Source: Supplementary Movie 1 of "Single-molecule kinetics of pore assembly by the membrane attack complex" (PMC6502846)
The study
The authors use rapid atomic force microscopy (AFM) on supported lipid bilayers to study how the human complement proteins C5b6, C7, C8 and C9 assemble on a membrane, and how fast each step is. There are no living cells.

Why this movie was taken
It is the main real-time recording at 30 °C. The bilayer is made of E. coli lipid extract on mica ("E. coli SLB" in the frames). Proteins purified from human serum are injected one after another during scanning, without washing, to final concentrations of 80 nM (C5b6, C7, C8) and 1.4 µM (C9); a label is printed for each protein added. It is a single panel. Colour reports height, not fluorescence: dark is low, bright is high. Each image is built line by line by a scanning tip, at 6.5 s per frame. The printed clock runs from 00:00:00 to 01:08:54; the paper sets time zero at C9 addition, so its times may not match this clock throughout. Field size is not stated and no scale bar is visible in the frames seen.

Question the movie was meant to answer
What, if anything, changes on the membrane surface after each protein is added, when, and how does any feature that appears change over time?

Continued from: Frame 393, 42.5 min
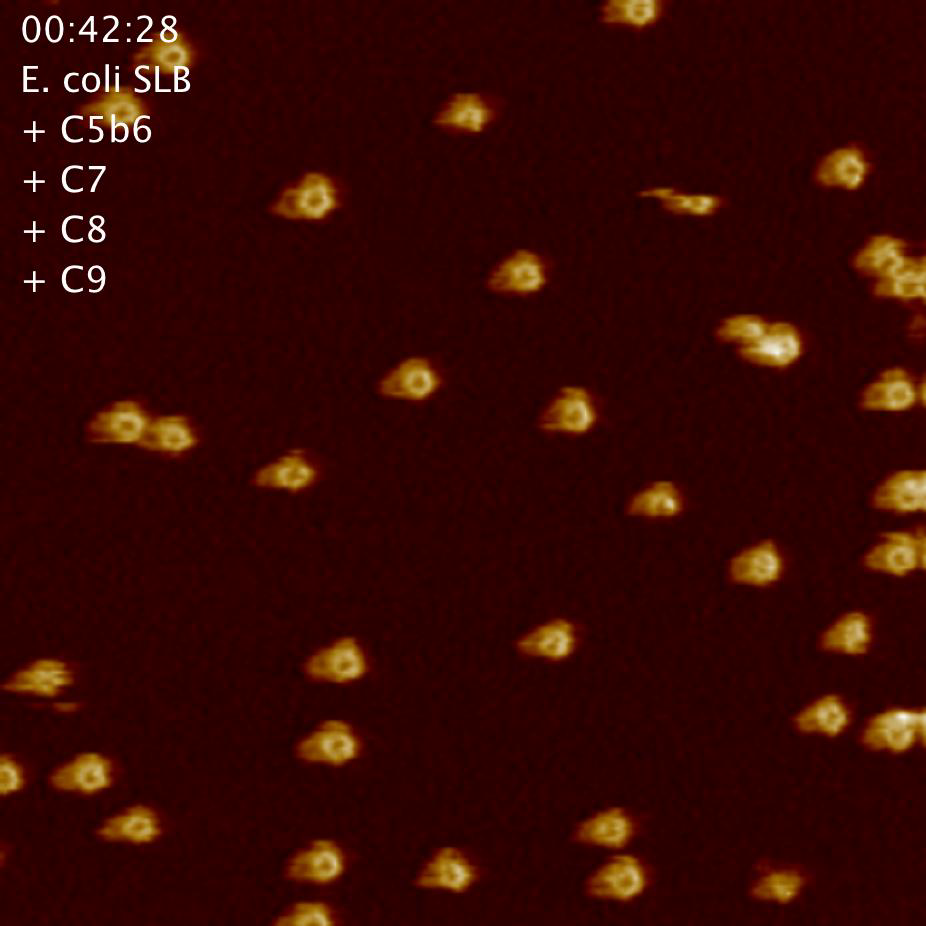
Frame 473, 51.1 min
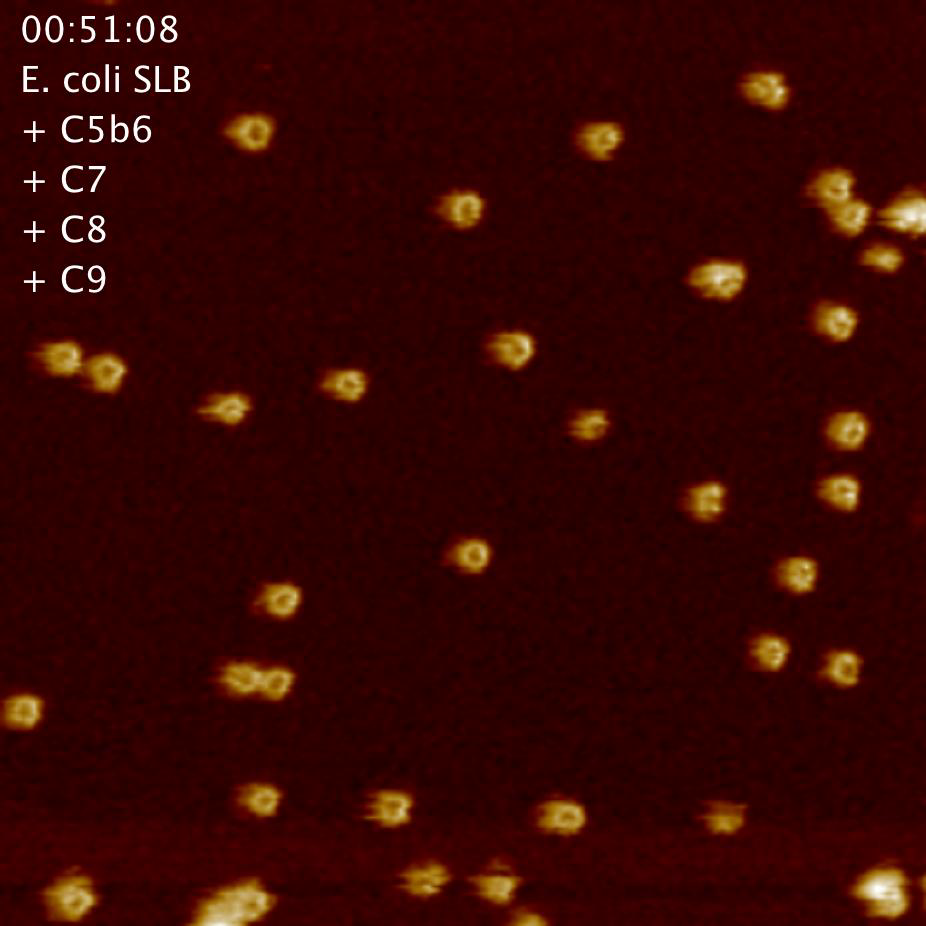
Pore assembly has nearly stopped adding to this patch, and the main activity is now completed pores moving in the lipid. Apart from rings drifting in at the edges, I see no site clearly grow from bare membrane, so new starts have probably become rare; C5b-8 or C9 could be limiting.

One pore can apparently be followed from stop to stop. The neighbour of the tall particle leaves, and a second particle stands beside another ring at 42.9 min. It peels off as a sliver at 43.3 min, is a free ring at 43.8 min, smears into a trail at 44.0 min and by 44.2 min sits beside a ring eight or nine ring widths away, where it stays. Keeping its ring shape after such travel means a closed barrel can diffuse, unless the tip swept it. The sliced complex was whole again at its own place within 13 s, so it was moving, not incomplete. Another ring slides about two ring widths between 45.1 and 45.9 min.

Most pores hold formation, perhaps through contact with the mica. Two assemblies remain small: the open arc that began at 36 min is still a C shape at about 48 min, with roughly half the raised volume of its neighbours, and a ragged particle near one edge has even less by then. Both look stalled. The rings' shared narrowing and later blurring reflect the tip.

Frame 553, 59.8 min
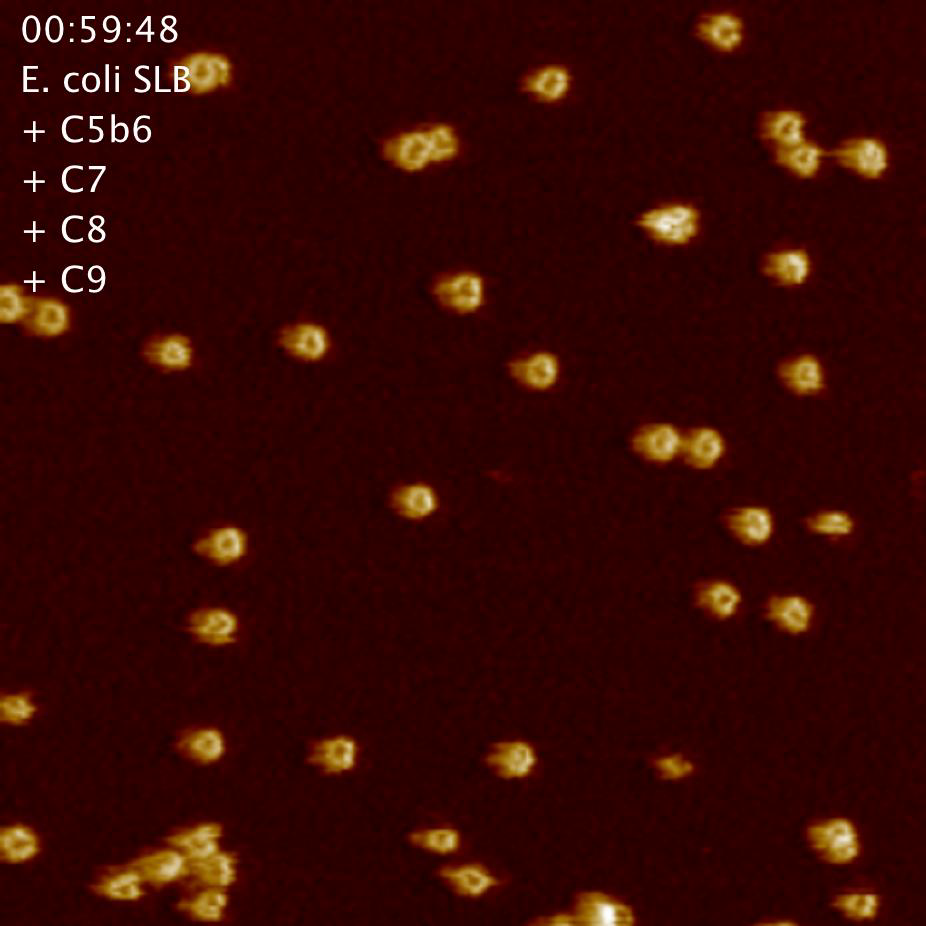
C9 has probably resumed building a paused pore. The open arc that began at 36 min stays small until about 51 min, enlarges at 51.6 min and is a full ring by 52.0 min, its raised volume doubling to nearly that of its neighbours within about a minute, and it then persists. An assembly can therefore wait some fifteen minutes and still finish. A second small, ragged complex stays small throughout, either paused or a contaminant.

The finished pores are still wandering, and some settle beside one another without merging. One leaves its place as a long trail at 54.6 min, stands alone for under a minute, then is gone by 55.7 min as another ring gains a neighbour. A second, near one edge, becomes a sliver at 55.0 min and by 55.7 min sits beside a ring and stays, each keeping its own opening. These are most simply pores sliding and docking, held by weak contacts or shared mica pinning; the tip could also have pushed them. A close pair elsewhere becomes a single ring by 55.5 min and slivers then show nearby, so contacts can break.

New assembly remains rare. A small particle appears beside a lone ring at 53.5 min and looks like a ring later; either C9 was adding or a mobile pore became steadier. The cluster at the lower edge is mostly drifting into view. Completed barrels show no clear sign of coming apart.

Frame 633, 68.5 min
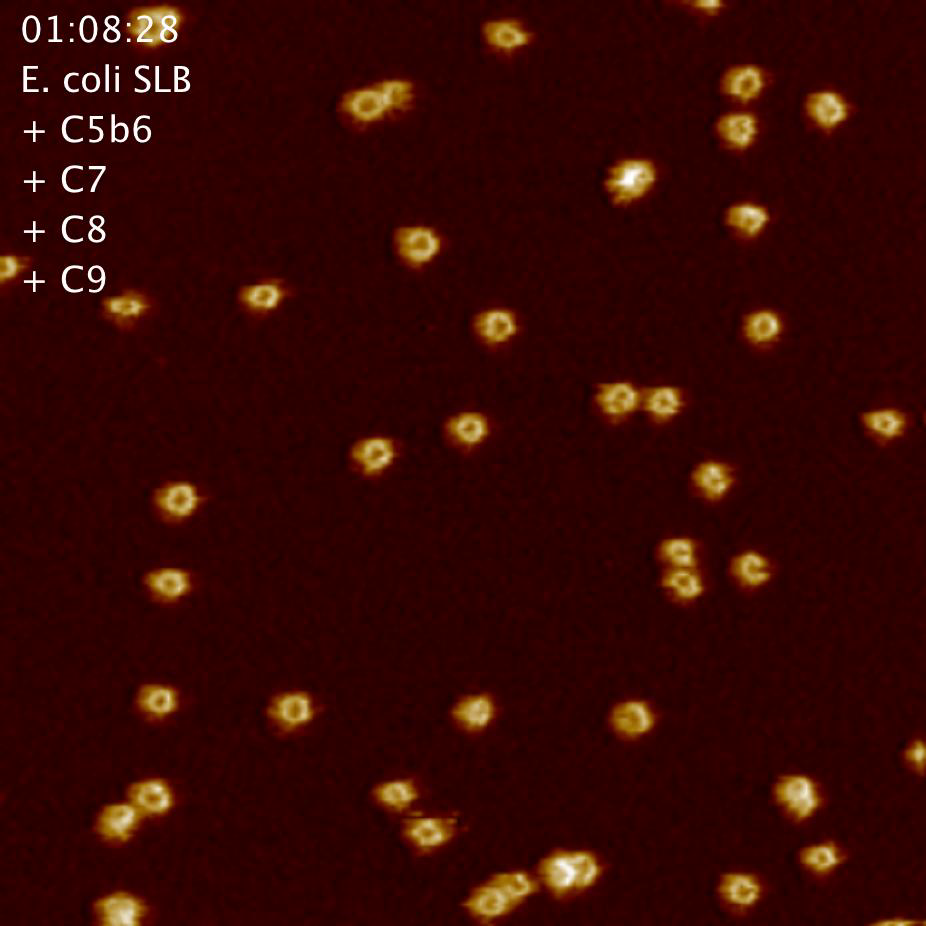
C9 is probably still completing a pore some 47 minutes after it was added. The small, ragged assembly that had stayed small ever since it entered the field at about 40 min is unchanged to 63.9 min, enlarges at 64.1 min and is ring-sized by 64.3 min, with a clear opening within the next minute. It kept its place throughout, so it was a working intermediate, and a pause of over twenty minutes need not be a dead end. Once released, it finished in well under a minute.

A second ring arises where there was only bare lipid and then a faint trace at 59.8 min: a small particle at 60.0 min, a small ring by about 61 min and a full one by 64.1 min. It may be a late new assembly, but it reads as a sliver again at 65.2 to 65.4 min, so a mobile pore settling there is also possible.

Completed pores keep exchanging neighbours. One, sliced at first, docks beside a ring at about 65.3 min, lies between two others at 66.1 min and is beside one of them, with a streak marking its path, at 66.3 min: probably the same pore hopping. The lower cluster of about five thins to a touching pair, so contacts are reversible, and departure explains this better than barrels dissolving. The lost sideways tails confirm that those came from the tip.

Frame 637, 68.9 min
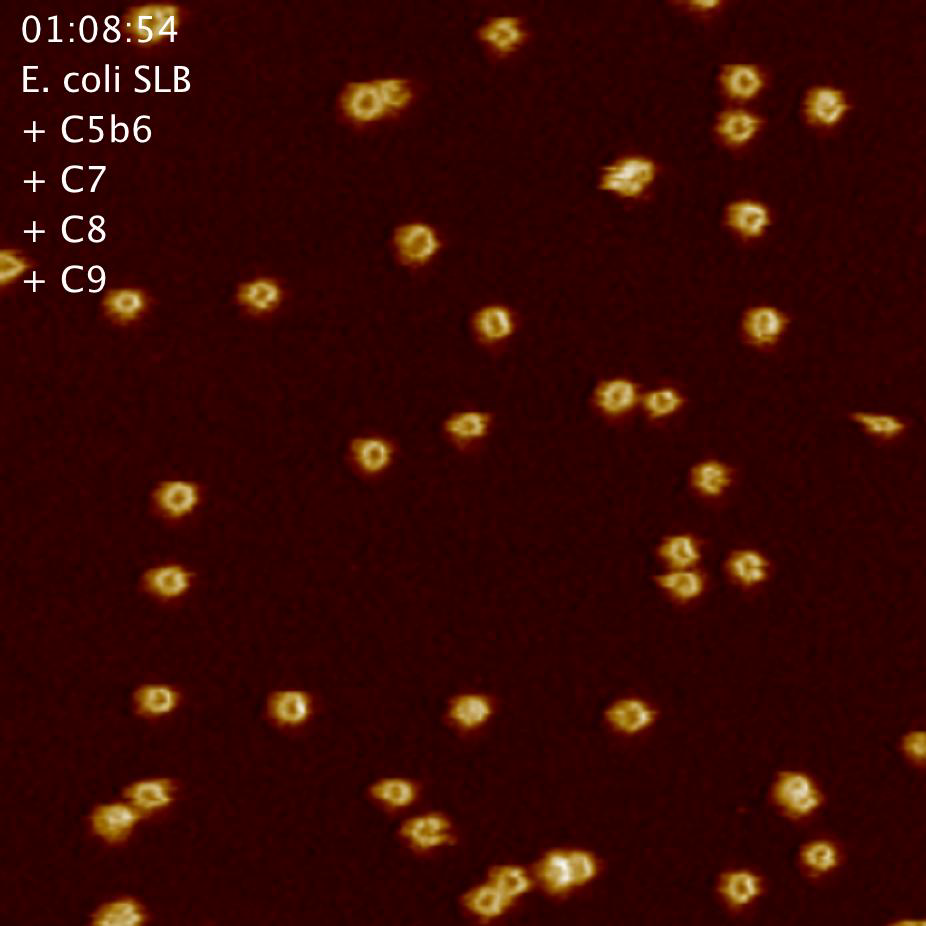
The membrane attack complexes neither multiplied nor came apart in these last 26 s: every one can be matched to its earlier position, allowing for slight drift, and none starts on bare lipid. About 52 min after C9 arrived, the population is close to a plateau, though rare late completions could not be expected in so short a window.

Single pores still give way locally. The ring near one edge is a ring for the first 13 s, then is scanned as a thin, slanted sliver, and a member of the touching pair is cut and partly restored. They probably shifted or were pushed by the tip between scan lines, since dissolving barrels should not recover. Another ring looks notched, closed, then notched again, so a gap in one image does not prove an open arc.

Across the movie, stable structures became common only after C9, consistent with earlier complexes being mobile and slow initiation followed by quick ring closure.

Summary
The membrane attack complex assembles in order: from other work, C7 anchors C5b6 to lipid, C8 inserts the first hairpins, and C9s add until a β-barrel closes. Here the bare bilayer carried only fixed specks and one pit. C5b6 (label by 2.6 min), C7 (7.4 min) and C8 (injection jolt by 12.1 min) left no lasting crowd, arc or ring, probably because bound complexes slid too fast to image. One ragged particle did settle at 15.8 min, before C9, but it collapsed soon after C9 came in.

C9 went in at about 16.8 min, and the first ring stood there about a minute later. About seventeen raised particles were present by 25.8 min and nearly forty by 42.5 min, though drift changed which membrane was counted. Followed against drift, a fixed half-field patch went from none at 17 min to about five rings at 26 min, eight at 37 min and ten by 60 min. Starts were staggered and most sites finished within half a minute to a few minutes, as expected if nucleation limits the rate. Two assemblies instead paused for many minutes and then closed, at about 52.0 and 64.3 min. New starts were rare after about 43 min. Finished rings persisted, but some moved and changed neighbours until the end.

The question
The movie answers partly. It shows clearly that stable ring structures become common only after C9: the lipid is nearly featureless at 0.0, 6.9 and 16.5 min, and bears rings with central openings at 25.8, 42.5 and 68.9 min. It also shows ragged or arc-shaped assemblies closing without later obvious widening.

It does not show whether C5b6, C5b-7 and C5b-8 were absent or bound but mobile. The jolted scans, including 16.9 and 42.2 min, hide the membrane at those moments. Drift, pore movement and the few sites followed mean the notes give an order and rough durations, not rate constants for each step.

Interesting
Completed pores move and pair reversibly. Rings docked, kept separate openings and parted again; one apparently crossed eight or nine ring widths between 43.8 and 44.2 min, leaving a trail. So a ring appearing at full size on bare lipid, as at 40.5 min, need not be new. I am confident they move, but not whether diffusion or the tip drives it. Varying the tip force, using a cushioned bilayer or tracking labelled pores optically would help.

Some assemblies pause and then finish. An arc begun at 36 min stayed open and about half-sized for fifteen minutes, then became a full ring within about a minute; another waited more than twenty minutes. I am fairly confident of both, as each kept its place. Removing or replenishing C9, or labelling it, would distinguish waiting for C9 from a blocked end or capture of a mobile fragment.

A hidden pool of precursors probably seeds pores. Rings grew on bare-looking lipid long after C8, but without washing, seeds could also arrive late from solution. I am moderately confident. Washing before C9, or single-molecule fluorescence of labelled C8, would test this.

